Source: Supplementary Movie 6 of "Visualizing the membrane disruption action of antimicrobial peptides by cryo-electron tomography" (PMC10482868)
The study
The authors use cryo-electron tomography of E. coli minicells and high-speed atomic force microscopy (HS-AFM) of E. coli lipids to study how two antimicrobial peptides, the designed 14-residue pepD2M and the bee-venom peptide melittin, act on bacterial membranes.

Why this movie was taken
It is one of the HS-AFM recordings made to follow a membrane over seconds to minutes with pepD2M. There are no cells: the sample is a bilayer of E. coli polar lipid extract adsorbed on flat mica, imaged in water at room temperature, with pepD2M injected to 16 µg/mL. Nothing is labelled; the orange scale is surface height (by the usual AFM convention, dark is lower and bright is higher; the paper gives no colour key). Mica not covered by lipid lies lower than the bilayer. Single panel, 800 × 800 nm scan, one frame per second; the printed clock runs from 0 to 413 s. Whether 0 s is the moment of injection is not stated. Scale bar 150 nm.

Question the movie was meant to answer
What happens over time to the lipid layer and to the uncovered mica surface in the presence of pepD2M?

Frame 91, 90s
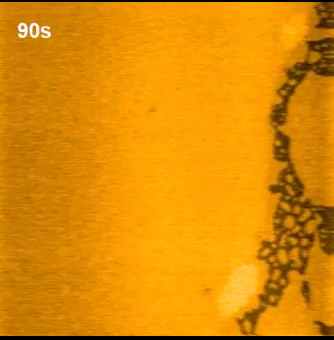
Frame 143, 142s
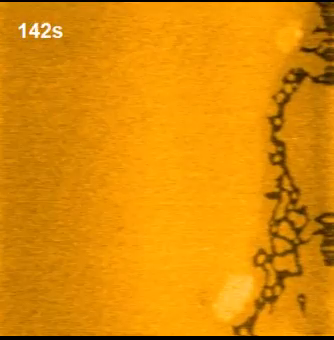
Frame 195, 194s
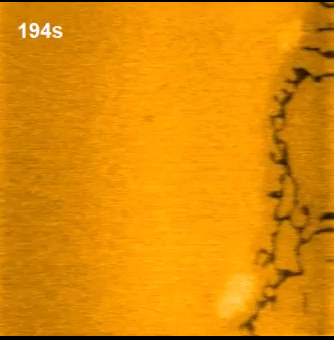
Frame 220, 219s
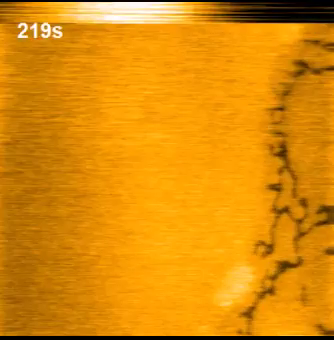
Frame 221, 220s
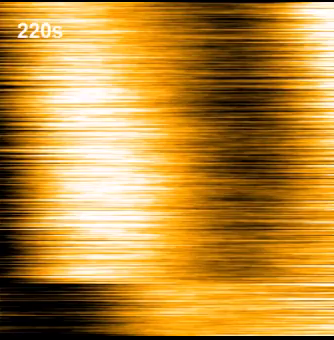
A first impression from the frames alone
New membrane stays lower along the old rim for more than five minutes: a footprint of the support rather than unmixed lipid?. Frames: a faint, fairly sharp step follows the former main rim from the filling phase to the last frame, although new and old membrane are continuous over long stretches. Established: lipids in a fluid bilayer should mix across such a boundary within seconds. Inference: the step may belong to what lies beneath. If cationic peptide coated the bare mica before lipid landed there, new bilayer could sit closer to the mica with less water beneath it, while the old sheet keeps its original water film. The height difference would then stay fixed even if lipids mix freely. Stronger adhesion there would also explain firmly held particles and stalled seams. Peptide-thinned or gel-like lipid remains possible.

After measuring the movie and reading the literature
Refilled membrane stays lower at the old edge
In one recording, lipid that refilled bare patches in the presence of an antimicrobial peptide sat roughly half a nanometre or more lower than the neighbouring old sheet, with a boundary that stayed within a few nanometres of its first position for over five minutes; why is untested.

No test of cause could be run here: there is no calibrated height, force curve, lipid-mixing measurement or peptide-free refill. The test that could be made, on old islands, came out against the pure support idea.

What is seen is solid but rests on one rim in one movie. When bare mica beside an E. coli lipid sheet fills in under pepD2M, the new membrane does not become level with the old. After registration on rim and seams, I find a drop of 20-25 grey units at the former rim; the original mica-to-sheet edge is about 130-140 units. If a bilayer is about 4 nm, that is roughly 0.6-0.75 nm, an inference. Virtual rims inside the old sheet give no drop, the step follows the rim with r=0.99, and it moves with the sample, not the scan. It begins abruptly at frames 72-73, earlier than first stated.

It is persistent but not perfectly fixed. Contrast falls by about a fifth, the midpoint creeps inward about 2 pixels, and the upper rows, fitted alone, suggest broadening from about 7 to 11 pixels, though those fits are loose. Even so, free mixing of fluid lipid would have erased it: the widths allow apparent diffusion of at most about 0.3-1.2 nm²/s.

The support explanation gains from movie 5, where 3 of 3 measurable refilled holes stay low, one of them checked with shifted masks. It loses elsewhere. Melittin movie 9 shows no low zone, so 1 of 2 testable movies repeats. And in movie 6, 2 of 2 old islands, which should have stayed high, fell by roughly 5-16 units as filling occurred and stand only 4-6 units above new membrane. The island fall depends on extrapolating the scan background, and the islands had grown during the movie, so this weakens the idea without excluding it.

I slightly favour a thinner, peptide-rich refill beside a slow or pinned sheet (about 40%) over a support footprint (about 35%); instrument and tip effects share the rest. The movie cannot separate bilayer thickness from the water beneath.

The paper reports deposition only; Fig. 4b and 4d show the low areas faintly without comment, and Fig. 6c shows the melittin case. The nearest paper opened, on CM15 with the same lipid, reports resealing and partial-depth filling. What remains new is the refill boundary keeping to the old rim. My search was limited.

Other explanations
1) Support footprint: peptide-coated mica or less water beneath the refill (about 35%). For: near-fixed position and r=0.99 with the rim; 3 of 3 measurable refilled holes low in movie 5; a weak old-island imprint of 4-6 G. Against: 2 of 2 islands should stand 20-25 G above new membrane but stand 4-6 G and fell with the filling; movie 9 shows no low zone. Escape: islands grew during the movie, so part of them may lie on already exposed mica, and the island comparison depends on extrapolating the scan background.
2) Flattening (about 12%). Row offsets and tilt did change on filling. Linear levelling cannot make a local step following a slanted rim, but could bias the island fall.
3) Tip convolution or feedback near seams (about 6%). Masking, seam distance and virtual rims argue against.
4) Soft refill indented by the tip (about 7%). No force data; untested.

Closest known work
Nearest opened: PMC10672887 (passages). CM15 on E. coli polar lipid on mica; voids reseal, with depth populations including 1.2 nm. Same lipid and partial-depth filling; differs in about 8-minute frames and, in the passages read, no static low refill along an old rim. What is left as new: a shallow refill whose boundary keeps to the former rim at 1 s time steps (1 rim in movie 6, 3 hole footprints in movie 5).
PMC4444833 (passages opened): LPS-made voids backfilled with lipid; gel refill stays unmixed for hours, and about 70% of holes recur in place. Same: persistent boundary, site memory; differs: chosen thicker gel lipid, no peptide.
PMC7725780 (passages opened): daptomycin HS-AFM, dimples 0.9±0.3 nm deep. Similar depth; differs as small, mostly mobile dimples.
PMC5449048 (abstract only): substrate effects through a 1-2 nm water layer; makes the footprint idea plausible.
PMC12735085 (abstract only): Pep-1 attacks patch edges; no such step in the abstract.

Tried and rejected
First rim-distance profiles were wrong because the mask included the empty left border; redone. A first registration failed on an unsupported option; rerun. Fits in frames 256-310 were unstable and lower-rim rows were largely masked, so per-row medians and direct contrasts were used; the fitted values that disagree are listed in the observation. Scan-locked bow rejected by drift and slanted rim; seam blur by seam distance; broad tilt by virtual rims. Frames 35-37 and 220-223 excluded for scan disturbance. A shifted-mask test was not run for holes 1 and 3 of movie 5.

